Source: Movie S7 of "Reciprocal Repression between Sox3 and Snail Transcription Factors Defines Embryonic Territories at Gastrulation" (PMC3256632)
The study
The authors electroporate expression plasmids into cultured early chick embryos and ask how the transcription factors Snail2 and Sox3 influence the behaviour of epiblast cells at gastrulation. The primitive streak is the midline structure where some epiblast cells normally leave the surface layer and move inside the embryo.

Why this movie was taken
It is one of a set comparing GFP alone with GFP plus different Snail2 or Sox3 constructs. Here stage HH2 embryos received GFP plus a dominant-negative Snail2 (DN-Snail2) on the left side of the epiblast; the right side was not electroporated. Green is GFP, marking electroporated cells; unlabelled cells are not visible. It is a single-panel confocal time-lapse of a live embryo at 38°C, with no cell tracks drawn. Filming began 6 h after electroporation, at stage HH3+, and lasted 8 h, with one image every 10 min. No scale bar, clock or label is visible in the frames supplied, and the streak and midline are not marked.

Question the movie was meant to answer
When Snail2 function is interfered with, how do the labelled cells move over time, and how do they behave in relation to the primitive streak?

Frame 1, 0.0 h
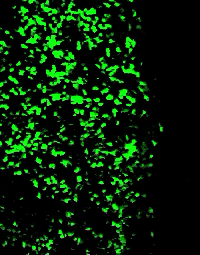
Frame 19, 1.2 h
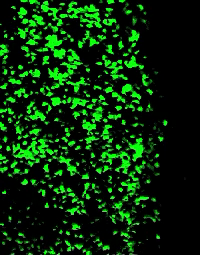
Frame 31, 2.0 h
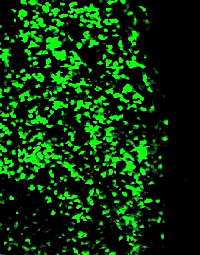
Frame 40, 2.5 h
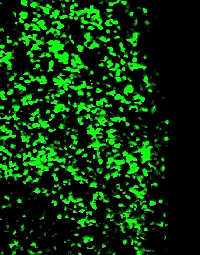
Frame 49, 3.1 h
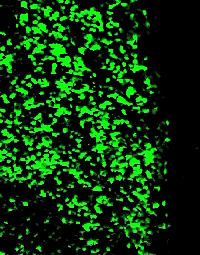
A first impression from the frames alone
Faint fringe cells become scarce as bright cells take over the border, which could be dose-dependent retention. Seen: early on, a zone of faint, blurred cells lies between the dense medial cluster and the presumed streak. As bright tissue closes up, from about 3.7 to 5.7 h, most of these faint cells can no longer be recognised, while some bright fringe cells persist to the end. Inference: GFP level may roughly report DN-Snail2 dose, so weak expressers may still ingress and strong expressers remain. Alternatives are that the faint cells brightened, were overlapped by incoming tissue, or already lay deeper. The background does not address dose.

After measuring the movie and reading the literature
Dim border cells mostly brighten or get crowded
Dim cells beside the streak become hard to pick out because at least 9 of 19 brighten and most of the rest are lost among brighter neighbours; cells that truly fade at the border were not mainly the dim ones (2 of 7 dim, 5 of 16 brighter), so dose-dependent retention is not supported.

First, what could not be tested: there are no z-stacks, no calibration of GFP to DN-Snail2, no dilution series, and the GFP-alone movie gave no tracks long enough to compare dim and bright cells. The dose idea is therefore unsupported here, not disproved.

When Snail2 is blocked in the chick epiblast, labelled cells move to the primitive streak and mostly stay at its edge. The first reader saw dim cells along that edge become unrecognisable from 3.7 to 5.7 h and proposed that weak expressers leave while strong ones are retained.

The dim fringe is real, but its absolute number does not fall in that window. Beside the midline drawn in Movie S8, dim objects number 6 at the start, 11 at 3.1 h and 10 near 5.5 h, dropping to 5 only at 8 h, while bright objects rise from 6 to 44. What falls is their share. Counts alone could hide turnover, so I followed individuals. Of 19 dim starters, 12 could be tracked long enough; 9 of those 12 ended at least 1.5 times brighter and 3 ended dimmer. Over the whole movie 11 of the 19 were lost where signal was still present, and 2 vanished. The tracker lost 9 of 9 dim cells that were erased from the images as a test, and agreed well with two of four published tracks, less well with the other two.

Some border objects do fade: 7 of 23 that came close to the midline, 2 of 7 dim and 5 of 16 brighter starters; a wider set gives 4 of 18 and 4 of 17. That they ingress is inferred. One measurement leans the other way: dim fringe tracks were kept less often at 5.7 h (0.33 against 0.47, n=15 each), but the interior shows the same gap (0.45 against 0.62), so dim objects are simply easier to lose.

My explanation is brightening plus crowding. Dim objects brighten 2.5- to 3.8-fold in four movies with usable tracks. Continued GFP accumulation is the likely cause, but it is untested; gain change and regression to the mean could contribute. Dim fringe cells move with bright neighbours, which argues against a separate deep layer without excluding it.

The paper reports the ingression block, with about 15% ingressing by my reading of Fig 4P, and no brightness split in Figs 1, 3, 4, the supplement or the text read. The nearest opened study found Slug-positive morpholino cells relatively enriched in mesoderm away from the streak. Nothing new is established here.

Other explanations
(1) Dose-dependent retention: about 0.07 as the main cause. Tests it needs and that CANNOT be run here: z-stacks, GFP calibrated to DN-Snail2, a GFP-alone match, a dilution series. For: fringe retention 0.33 faint vs 0.47 bright at f88, n=15 each. Against: the interior shows the same difference (0.45 vs 0.62); fading at the midline 2/7 vs 5/16 and 4/18 vs 4/17. Too small to exclude a modest effect. (2) Overlap alone without brightening: part of the best explanation; tracks lost with signal present 11/19 faint, 12/16 mid, 7/15 bright. (3) Faint cells already deeper: about 0.10. For: no z-stack, 7 of 23 dim near the midline. Against: co-movement with bright neighbours; deep cells could still be carried along. (4) Gain, display or compression change: about 0.08. For: saturated area 3.5%->15.5%. Against: some objects dim while others brighten in the same frames.

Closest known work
Nearest opened: PMC4838233. SNAI2 morpholino in HH3-4 chick epiblast: cells still Slug-positive were relatively enriched in mesoderm away from the streak, Slug-negative ones preferentially near the streak, close to the idea that incompletely inhibited cells leave. Differs: fixed sections, Slug protein rather than GFP level, morpholino rather than DN-Snail2; many Slug-negative cells still underwent EMT. PMC3256632 (source, opened): same movie, ingression block with a remaining minority, no brightness split. PMC1885949 (opened, find only): PTEN overexpression blocks EMT of ingressing chick cells; no brightness split in the passage returned. PMC10171865 and PMC7511600: abstracts seen in search only. Left as new: nothing established; a live-imaging test of the level of inhibition versus exit remains undone as far as I found.

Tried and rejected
Fringe versus interior survival by brightness tercile: faint kept less in both places, so it cannot separate dose from easier loss of dim objects by the tracker. Initial distance (p=0.25) and minimum distance to the midline (p=0.10) did not separate faders from others. Among 5 objects starting within 20 px of the midline, 0/1 faint and 2/4 brighter faded: too few. One of the 8 faders in the wider set starts late, at f73. GFP-alone per-cell survival failed for lack of distinct frames. Search for GFP onset kinetics in chick found no direct measurement.

